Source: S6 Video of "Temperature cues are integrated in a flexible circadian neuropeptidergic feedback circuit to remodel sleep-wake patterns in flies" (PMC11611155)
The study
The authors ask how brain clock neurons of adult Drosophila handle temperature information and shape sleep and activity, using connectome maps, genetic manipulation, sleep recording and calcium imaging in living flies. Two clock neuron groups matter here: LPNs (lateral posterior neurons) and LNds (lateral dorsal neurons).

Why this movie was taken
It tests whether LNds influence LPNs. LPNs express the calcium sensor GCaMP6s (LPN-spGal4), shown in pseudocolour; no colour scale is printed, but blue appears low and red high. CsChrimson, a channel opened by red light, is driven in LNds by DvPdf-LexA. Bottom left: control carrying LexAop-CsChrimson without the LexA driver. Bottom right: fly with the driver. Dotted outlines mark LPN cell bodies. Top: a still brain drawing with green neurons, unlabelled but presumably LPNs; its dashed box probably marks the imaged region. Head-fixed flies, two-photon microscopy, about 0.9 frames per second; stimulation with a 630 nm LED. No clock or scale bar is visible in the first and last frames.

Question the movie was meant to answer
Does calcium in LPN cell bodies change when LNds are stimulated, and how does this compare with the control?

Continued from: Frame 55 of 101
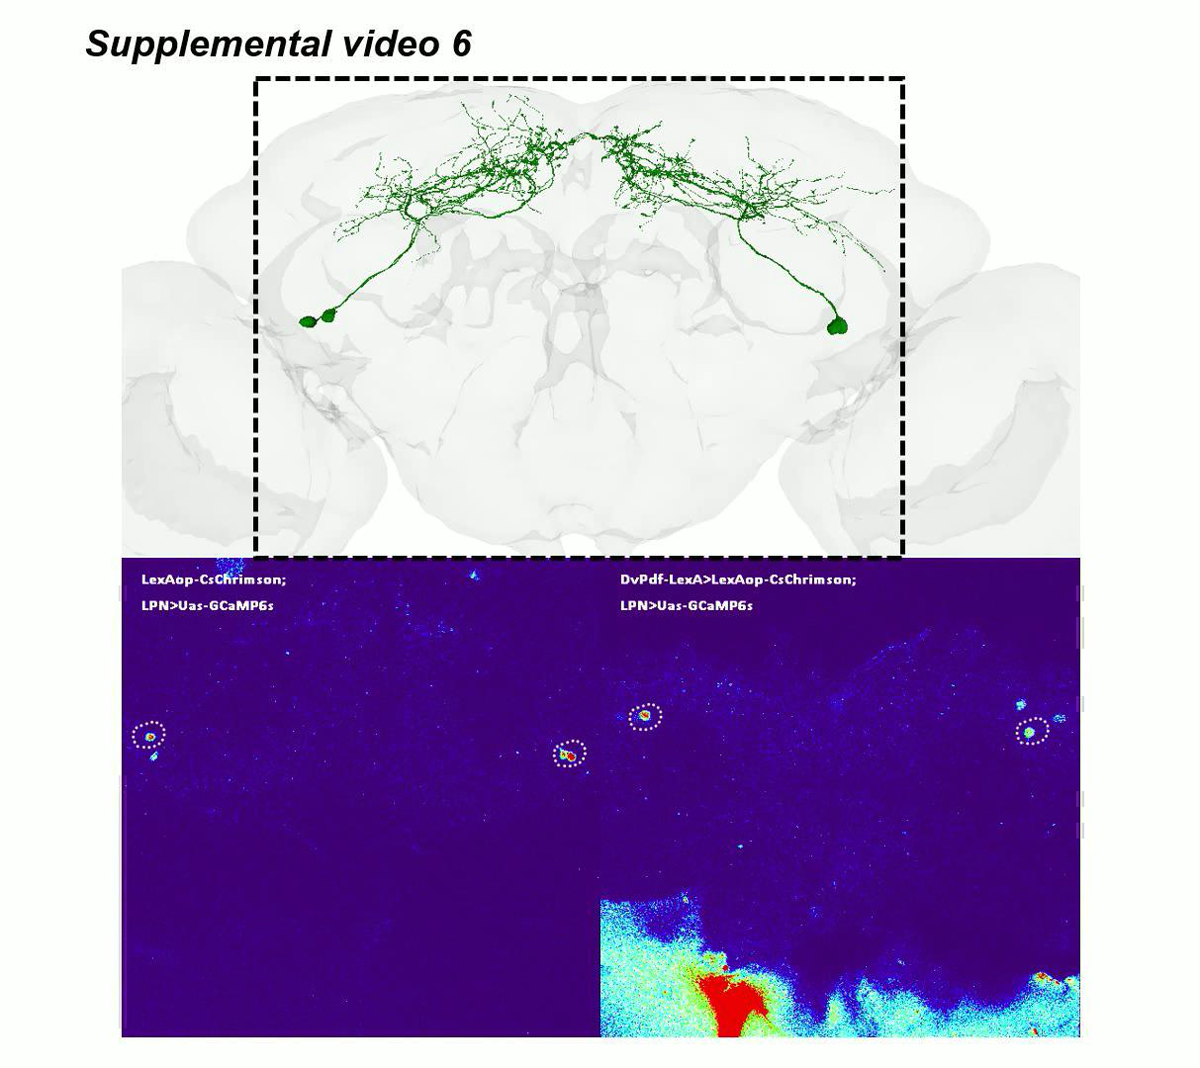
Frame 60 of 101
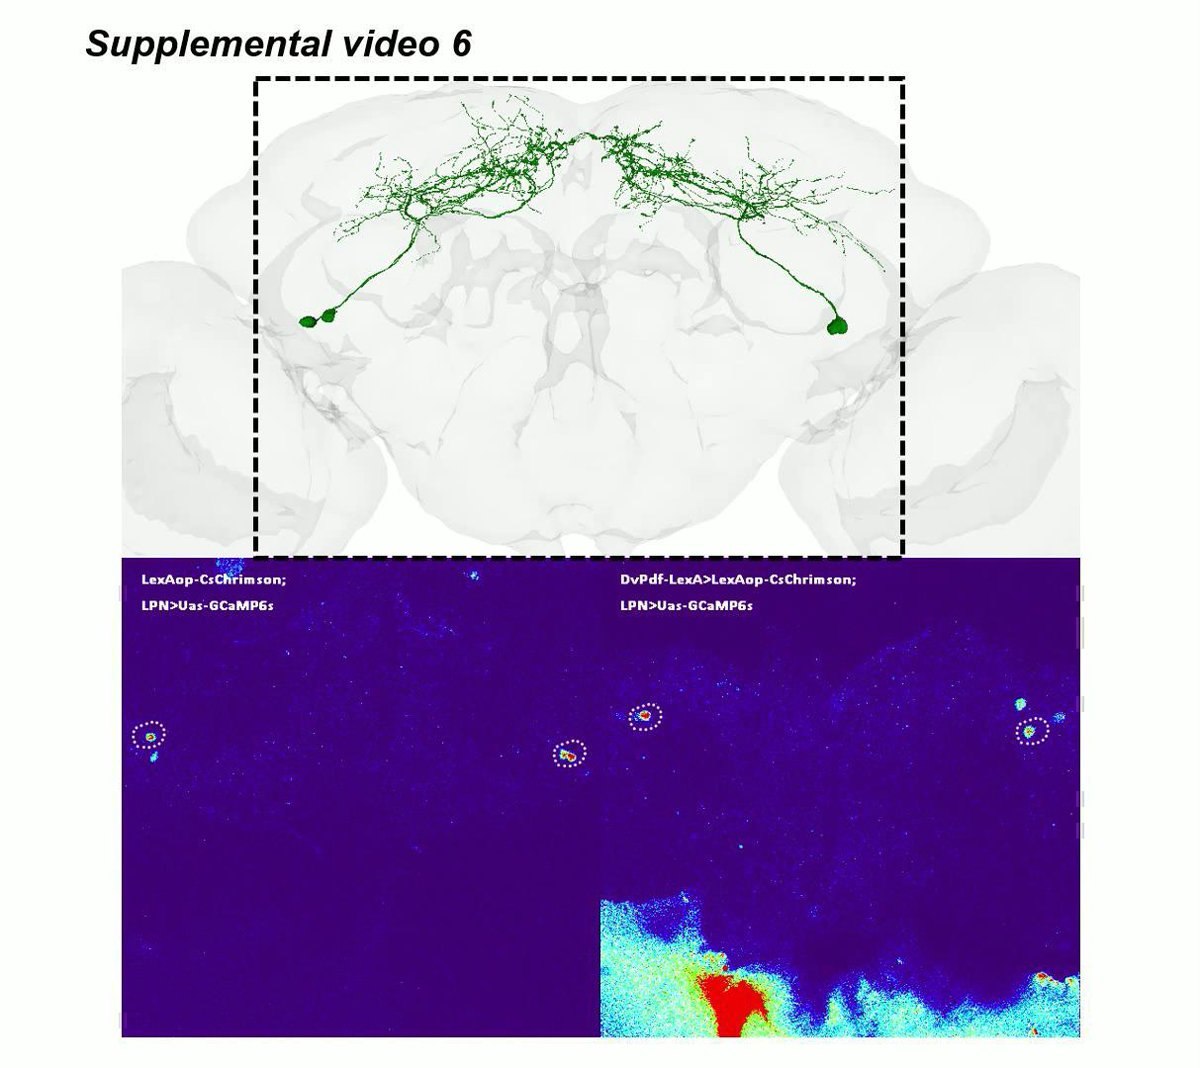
LPN calcium in the driver fly stays near rest, with a brief brightening in one hemisphere. The brighter outlined soma has a somewhat larger core but remains within about its pre-light range. Its opposite partner is modestly brighter, and the unoutlined cell beside that partner rises for this scan to about the level it had during the light. The control somata change little.

With LNds undriven for about 2 s, this one-sided brightening is not a return of the shared response. It resembles the fluctuation on the same side before the light, at frame 21, where neighbouring cells also changed together. Spontaneous firing shared by neighbouring LPNs would do this, but so would a small focus shift, since cells lying at similar depth would brighten together. This is a useful measure of the noise: the dimmer soma can reach partway to its stimulated level on its own for one scan, whereas during the light it stayed higher for five. No suppression by a slow peptide is visible so far.

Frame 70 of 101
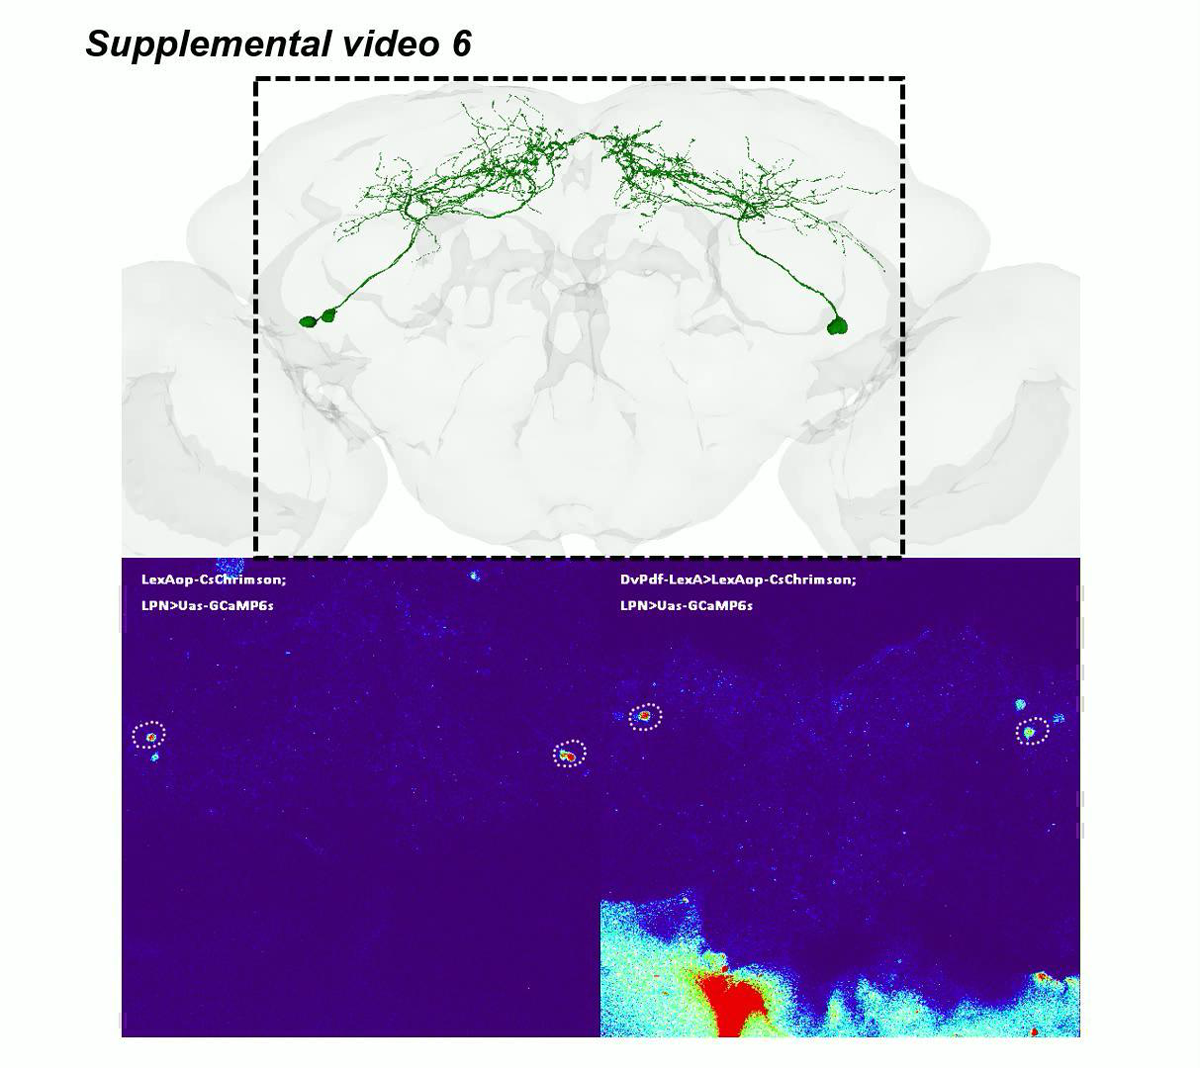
LPN calcium shows no shared, lasting change about 4 to 5 s after LNd stimulation ended. In the driver fly, the brighter outlined soma stays near its pre-light level. On the opposite side the outlined soma, the unoutlined cell beside it and a fainter neighbour all dim together for the scan that starts at frame 65, then recover in the scan at frame 70. The control somata stay near their usual levels, the single one with a slightly fuller core.

Three neighbours dimming and recovering together points to a small tissue or focus shift as the simplest cause. A brief shared pause in LPN firing is possible, because GCaMP6s can brighten within about a second when spiking resumes. Inhibition from LNds should also reach the other hemisphere if the driver labels them evenly, and the opposite soma shows no matching fall. The LPNs are therefore probably back at rest, and a weak late effect would need averaging across cells and flies.

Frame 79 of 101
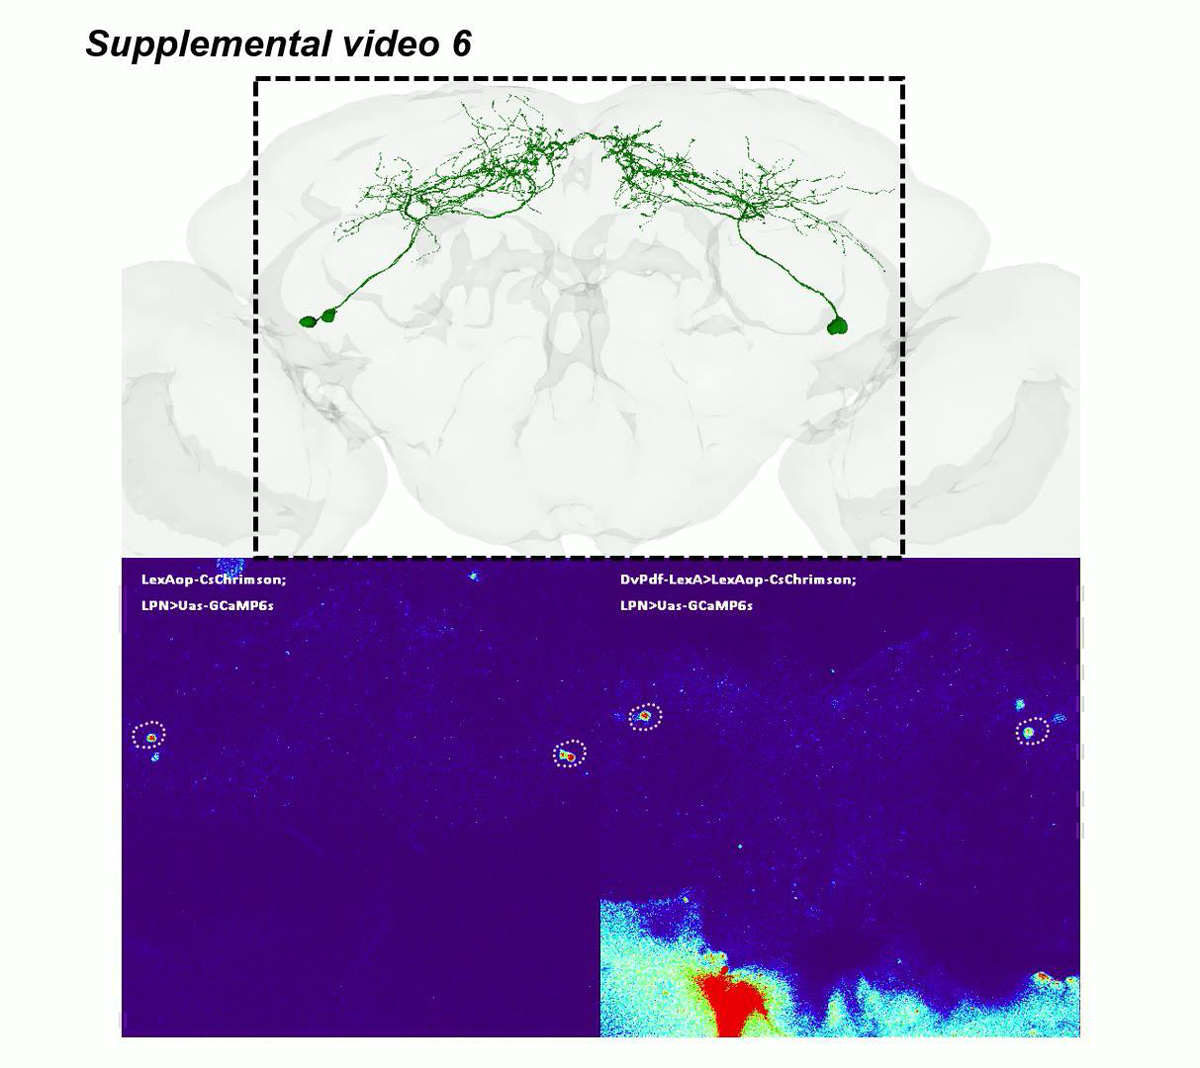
LPN calcium shows no lasting change in either fly, now about 6 to 7 s after LNd stimulation ended. In the driver fly, the brighter outlined soma stays near its pre-light level with a moderate bright core. Its opposite partner is at or slightly above its own and, like the unoutlined cell beside it, varies only within flicker. The control somata are equally steady.

This stability suggests that LPN calcium follows LNd drive and does not outlast it by more than a scan or two. A peptide effect that keeps LPNs excited or suppressed for several seconds is therefore not seen, although modulation over tens of seconds remains possible. It also gives no sign of rebound firing, which could follow release from strong inhibition.

Two limits remain. The brighter soma's core touches the top of the display range, so the size of its earlier rise may be underestimated. In many insect neurons spikes start in the neurite, away from the soma, so somatic calcium may report only part of the input that dorsal LPN branches receive.

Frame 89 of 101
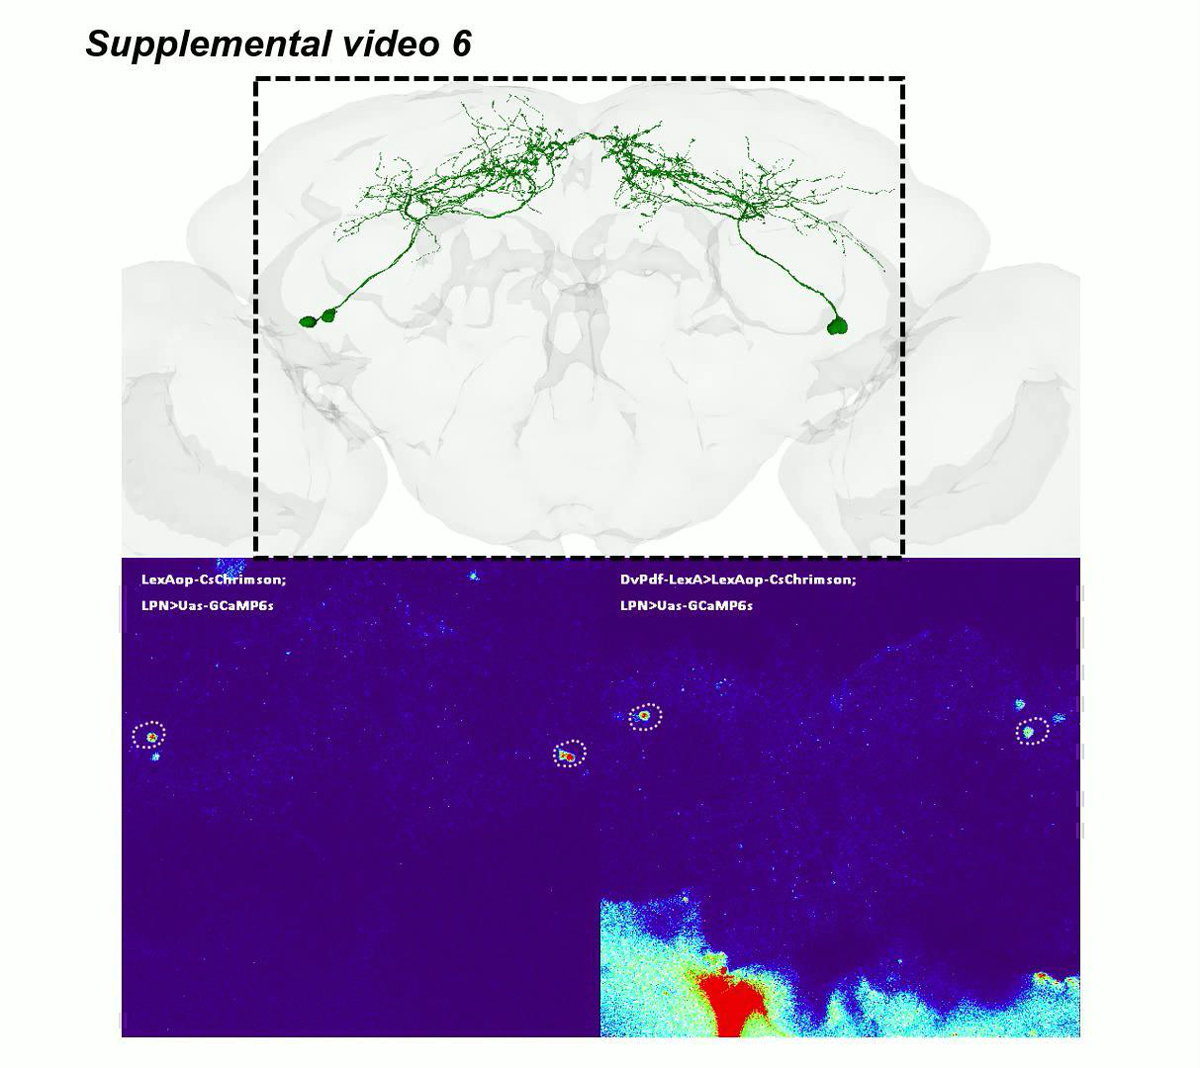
LPN calcium may be drifting slightly lower in the driver fly about 8 s after LNd stimulation ended. The brighter outlined soma loses most of its top-of-range core in the scan that starts at frame 84 and stays a few percent below its pre-light range in the latest scan. Its opposite partner is at its own pre-light level in both scans, no lower. The control somata do not dim, and one is a little brighter.

A delayed peptide effect from LNds that reduces LPN firing would fit a fall below rest, but it should act on both hemispheres if LNds are labelled evenly, and only one soma is low. Slow tissue drift is simpler, because the cells in both flies have moved slightly since the start and a focus change would lower one soma without the other. Bleaching confined to the driver fly is also possible. The change is much smaller than the rise during the light, so it gives no good evidence of suppression below rest.

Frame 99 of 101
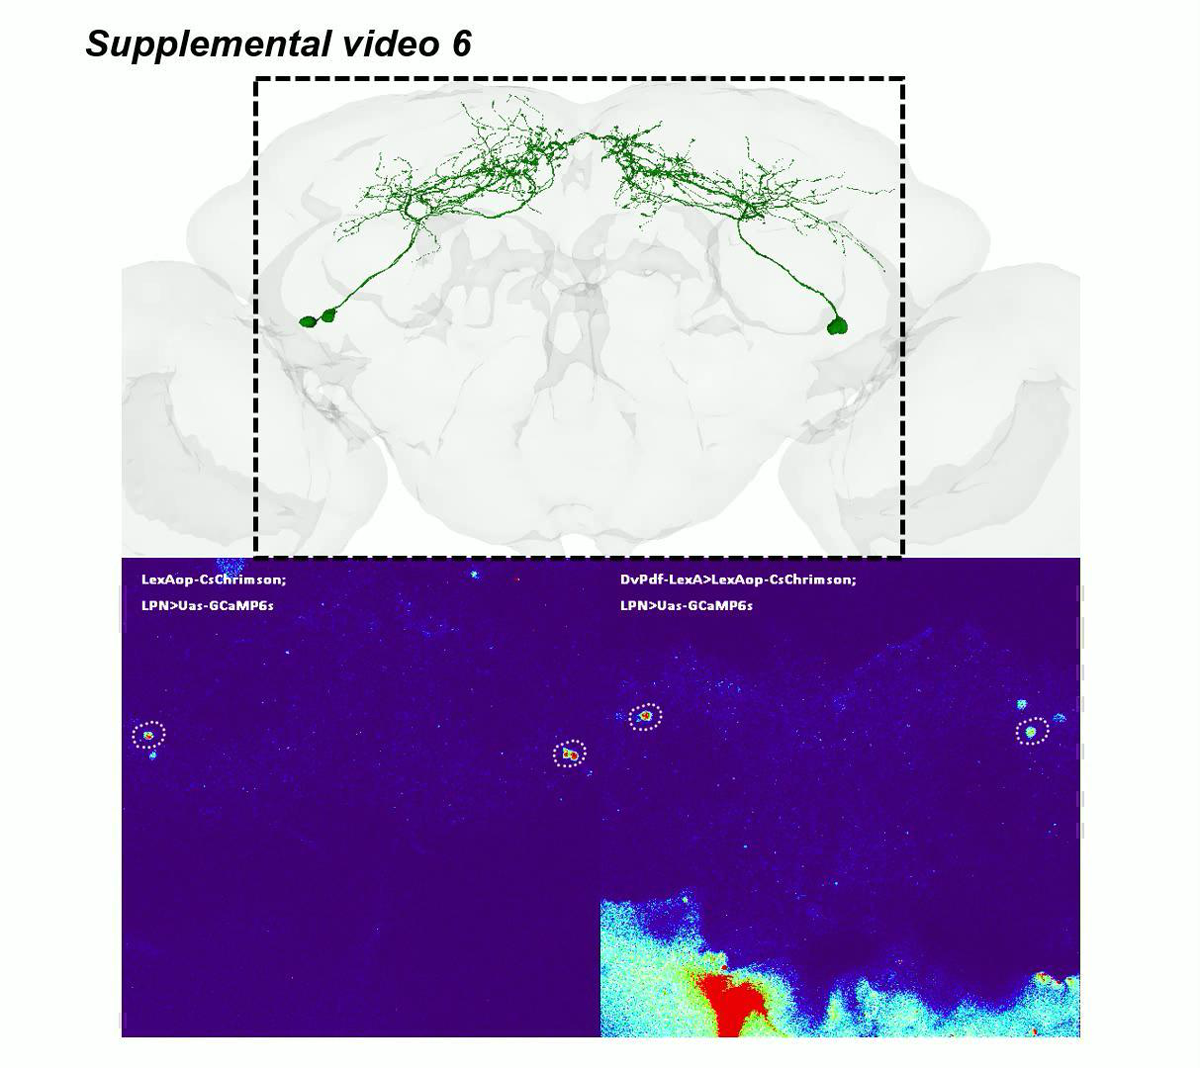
LPN calcium is not newly sampled in frame 99, because its noise pattern matches the very first scan, so the movie has looped back to its start. The apparent return of a strong core in the brighter driver soma is therefore the pre-stimulus state shown again, not recovery. The last new scan, at frames 94 to 98, leaves that soma with a small bright core and adds signal from faint tissue beside it. Its opposite partner is slightly below its pre-light level, and the control somata hold theirs.

That scan, about 10 s after LNd stimulation ended, shows LPNs near rest, perhaps a little low in the driver fly. Slow focus drift can explain this, and a weak late inhibition is not excluded. The clear event remains the rise in both driver somata that accompanied the light and faded within about two scans of its end. LNds therefore probably excite LPNs, directly or through other cells, while nothing here shows which transmitter or peptide carries the signal.

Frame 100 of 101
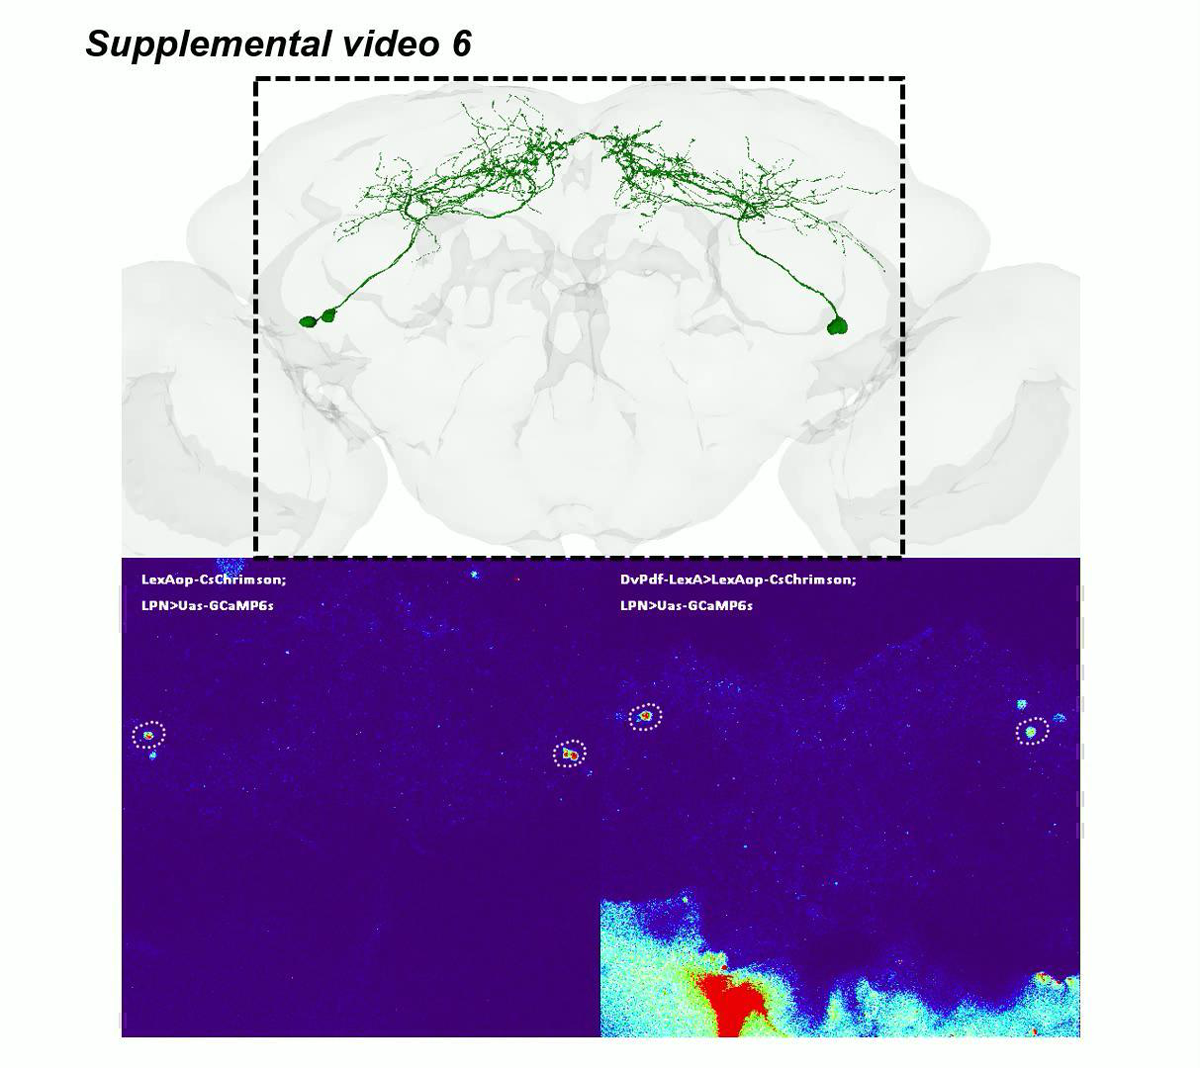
LPN calcium gains no new evidence in frame 100, which again shows the repeated first scan. The resemblance between the end and the start of the movie is therefore not proof of recovery. The true last scan, at frames 94 to 98, serves for that, and it leaves the LPNs near their resting level, or slightly below it in the driver fly.

Taken over the movie, LPN somata in both hemispheres of the driver fly gained calcium during the five scans with LED light and returned to about baseline within one to two scans after it, whereas the control somata did neither. That pattern fits LNd activity depolarizing LPNs while it lasts, with calcium clearance following soon after. It does not fit inhibition during the light. One fly per genotype, a clipped brighter core and the lack of any direct view of LNd firing limit how strongly this can be stated, and the PDF neurons that DvPdf drivers label could contribute.

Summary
LPNs are clock neurons with lateral cell bodies and dorsal branches, where other clock cells can contact them. Their GCaMP6s level reports the balance of calcium entry and clearance. Each scan is held for four or five movie frames, so the recording covers 20 independent scans, about 22 s; frames 99 to 101 only repeat the first scan.

From frames 1 to 25 (five scans), LPN calcium stays near rest, except that the dimmer driver soma brightens in the fifth scan, before the light. LED light is present in the five scans from frame 26 to 49, about 5 to 6 s. In all five, both outlined driver somata are above every scan without light. The brighter one rises by about 20% on the display scale and the dimmer by about 40% over its first four scans. The control somata stay within about 5% of theirs on average. The rise is present in the first stimulated scan and holds without building. After the light, the dimmer soma is back at baseline in the first scan and the brighter one in the second. The last true scans are near rest or slightly below, which slow focus drift can explain.

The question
Yes, in this pair of flies. LPN calcium rises in cell bodies of both hemispheres while LNds are stimulated and falls soon after, and the control shows no matching change. Stray light is an unlikely cause, since the cells lie in rows read without LED light and the tissue between them does not brighten. This supports net excitation of LPNs by LNds and gives no sign of inhibition during the light.

The evidence has limits. There is one fly per genotype, the brighter core is clipped, and cells on the dimmer soma's side fluctuate together outside the light (frames 21, 60 and 65), probably partly through focus shifts. CsChrimson firing of LNds is not shown, and DvPdf drivers also label PDF neurons, so neither a direct synapse nor LNds as sole source can be inferred.

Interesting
First, the rise appears within about a second of light onset and then stays flat, even in the unclipped dimmer soma. Fast transmission that reaches a balance with calcium clearance could explain this. Peptides remain possible, because one LNd group expresses neuropeptide F and its receptor isoforms occur across clock clusters (PMC11621569). Confidence is low to moderate. Faster imaging with transmitter blockers, and knockdown of the neuropeptide F receptor in LPNs, would separate them.

Second, a companion movie of this study (S5) is titled as showing that LPN activation lowers calcium in LNd terminals. If LNds excite LPNs, as here, the pair would form a negative feedback loop that limits LNd activity. This is a guess from two separate movies. Imaging both groups while silencing LPN output during LNd stimulation would test it.

Third, the unoutlined cell beside the dimmer soma also brightens in all five stimulated scans, by about 30%. If it is an LPN, LNds may recruit several group members together. It reached the same level once without light, at frame 60, so confidence is low to moderate. Marker staining, a calcium-insensitive reference fluorophore and traces of every labelled cell would help.

